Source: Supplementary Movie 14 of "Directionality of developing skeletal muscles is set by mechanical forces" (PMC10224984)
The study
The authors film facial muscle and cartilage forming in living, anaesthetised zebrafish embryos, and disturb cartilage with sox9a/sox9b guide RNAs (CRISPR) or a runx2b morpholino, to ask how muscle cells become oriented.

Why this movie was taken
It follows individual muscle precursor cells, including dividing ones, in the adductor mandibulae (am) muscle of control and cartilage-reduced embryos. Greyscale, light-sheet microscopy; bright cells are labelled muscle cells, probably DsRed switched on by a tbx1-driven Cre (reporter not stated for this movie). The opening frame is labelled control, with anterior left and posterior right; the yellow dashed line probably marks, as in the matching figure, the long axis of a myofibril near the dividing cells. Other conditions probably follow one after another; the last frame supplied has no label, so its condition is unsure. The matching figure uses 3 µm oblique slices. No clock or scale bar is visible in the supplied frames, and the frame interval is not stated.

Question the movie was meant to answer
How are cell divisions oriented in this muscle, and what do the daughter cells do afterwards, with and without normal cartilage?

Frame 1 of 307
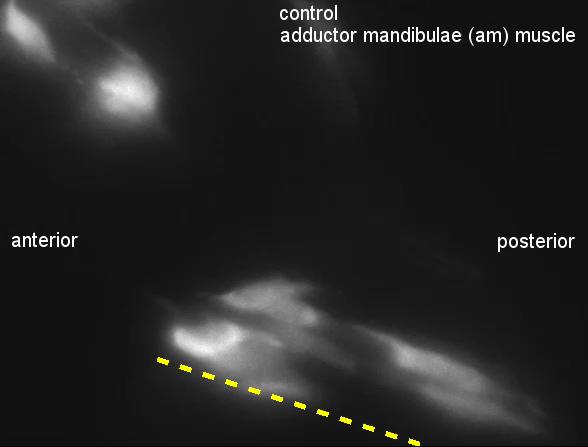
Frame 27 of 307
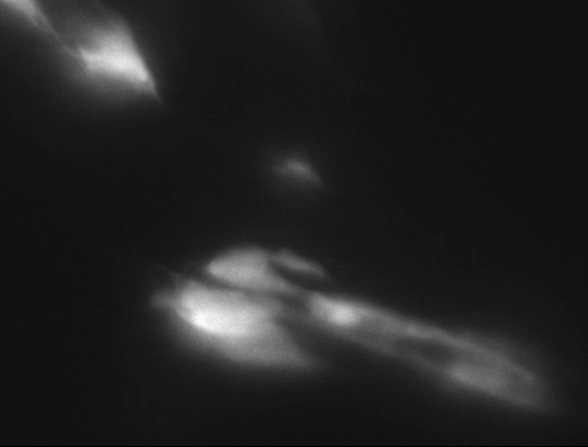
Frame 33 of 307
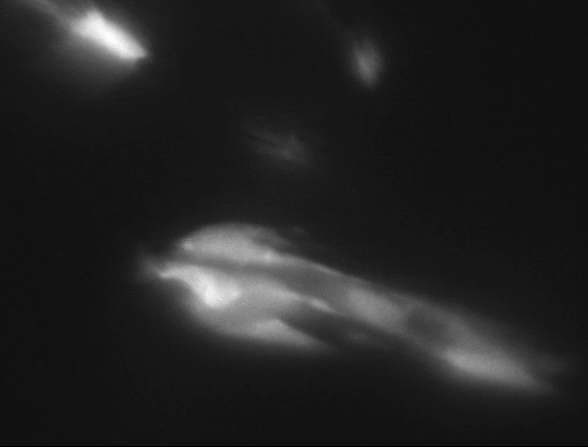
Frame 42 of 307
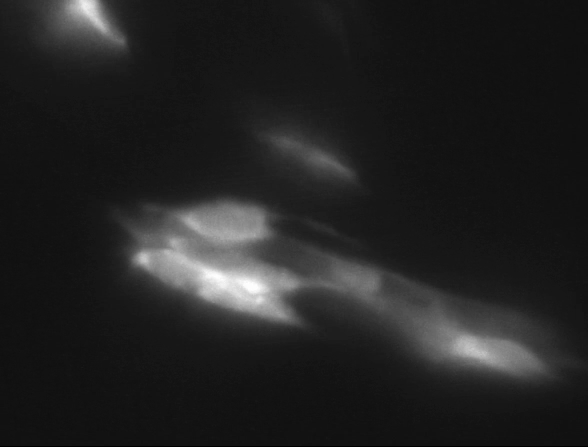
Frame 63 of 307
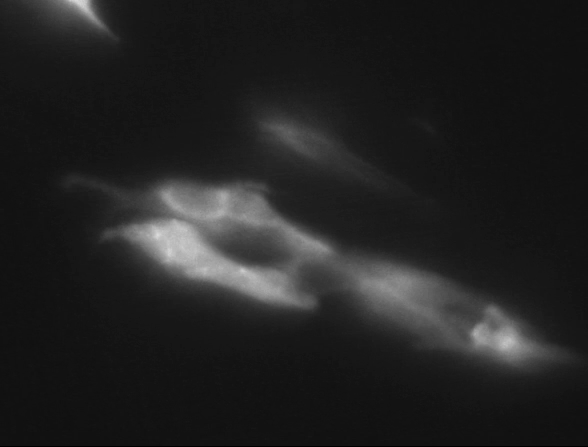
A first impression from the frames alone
The control muscle turns and lengthens during filming, so the reference axis does not stay fixed. Seen: the line from anterior to posterior tip becomes steeper through the control clip, by roughly ten degrees by eye. The labelled bundle also becomes longer and thinner, mostly by gaining length at its anterior end, and it turns toward the steeper slant already held by the dim profile outside it. The notes treat direction as simply persisting. Inference: the muscle may be reorienting as a unit, perhaps pulled by growing attachment sites. Division and cell angles measured against an axis drawn once could then be off by an amount similar to the reported 20-25 degree deviation. Embryo rotation or a changing oblique slice could do the same.

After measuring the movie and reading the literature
Growing jaw muscle turns, but axis was matched
In the one normal zebrafish in this clip the jaw-closing muscle lengthens and turns by about 15 degrees, as in two other films of normal embryos, but the reference line matches the muscle's angle when the cell divides, so the turn does not spoil that division example.

First, what could not be tested. This clip has no cartilage channel and its 3 micrometre slices were chosen by hand at every time point, so it cannot by itself separate muscle rotation from re-slicing. The cartilage-reduced clips have no coherent bundle to measure.

The movement is there. In this one control embryo the jaw-closing muscle tilts from about 12 to 28 degrees over about 7.6 h, 2.1 degrees per hour, and lengthens from 406 to 566 pixels. Two other angle measures agree, and the change is gradual. It thins only slightly, and the whole bundle also drifts up the image. A dim neighbour shows no matching turn, but its fit is noisy.

Other controls mostly agree. In Movie 10 the muscle turns from -3 to 64 degrees, 2.8 degrees per hour, while one compact neighbour barely turns, though it could be measured in only 48 of 95 frames. A second neighbour, a thin upper strand, does turn by about 24 degrees, so some movement is shared. In Movie 8 the muscle turns from 6 to 49 degrees and the palatoquadrate cartilage turns the same way, from 1 to 33, with a poor late fit. In Movie 9 control, where the cartilage stays near horizontal, the muscle holds about -25 degrees in five sampled late frames. Together these fit a muscle that turns with the jaw cartilage it is attached to. That the cartilage pulls it round is inference.

The worry about the division axis mostly falls away, for the single control division shown. The dashed line lies at 18.0 degrees. The bundle is about 12-13 degrees by mask on the opening frame but about 17 around the division (16.5-19.7 by structure tensor). The cell splits at frame 57. Figure 4k draws the line on the division frame and defines it as the nearby myofibril. The line was probably set at division and merely displayed on the title frame. Over the 30 minutes in the figure the muscle would turn about one degree. I did not find the '20-25 degree' deviation in the paper or peer-review file. The sox9 and runx2b lines remain unchecked.

The paper already shows the tilt and lengthening in Figure 4a and Movie 8, plots cell orientation relative to the cartilage in Figure 4d, and says the muscle elongates along the expanding cartilage as its attachments move. Only a rate was not found in print, there or in five searches. This is a correct observation of expected growth, with a measurement concern that does not hold for the control example.

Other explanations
1) Embryo roll or drift. For: the whole bundle shifts up about 105 px; in Movie 10 the thin upper strand also turns about 24 deg. Against: the dim profile here shows no matching turn (noisy) and one Movie 10 neighbour stays near 32 deg in 48 measurable frames. About 15% as main cause of the angle change; probably contributes.
2) Changing hand-picked oblique slice. For: stated for this movie; fibres come in and out of view. Against: gradual course, and same direction and similar rate in the rendered Movies 8 and 10. About 10% as main cause; may add degrees and apparent length.
3) Mask shape changed by cells joining or leaving. Against: structure tensor and tip chord agree. Under 5%.
4) Division angles wrong by about the stated deviation. I found no '20-25 degree' figure. In the 30 min of Fig. 4k the turn is about 1 deg. Under 10% for the control example. Not testable for sox9 and runx2b: lines at 13.3 and -7.1 deg, but no coherent bundle lies beside the dividing cells to compare with.

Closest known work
Nearest, opened: PMC10224984 (the source): same muscle and stage, lengthening with moving attachments, visible tilt in Fig. 4a, orientation relative to pq in Fig. 4d; what is left is only a rate in deg/h. PMC5739505 (opened by keyword): time-lapse of zebrafish jaw muscles from 48 hpf; follows ventral muscles, no am rotation in the passages read. Not opened, title and abstract opening only: PMC9296026 (growth orientation in the larval jaw joint), PMC2543113 (trunk fibre elongation), PMC3157006 (division orientation of satellite cells on fibres in vitro).

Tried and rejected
Mask at threshold 70 lost half the early bundle and at 35 the last frame; threshold 40 with overlay removed was used. The first dim-profile search picked up other objects; replaced by a local-peak mask, which still gives some wild values. Movie 8 masks before frame 39 caught yolk. Daughter-pair axis gave 10 to -7 deg because neighbours merged in, so no division angle is claimed. My earlier statement that the Movie 10 neighbour stays at 30-36 deg in most frames was too strong: separable in 48 of 95 frames, 5-95% range 21-37 deg. Movie 9 sox9 and runx2b masks jump between different cells (-34 to 35 deg and -39 to 13 deg for the largest object), so they do not show absence of turning. Five searches found no paper measuring this turn.

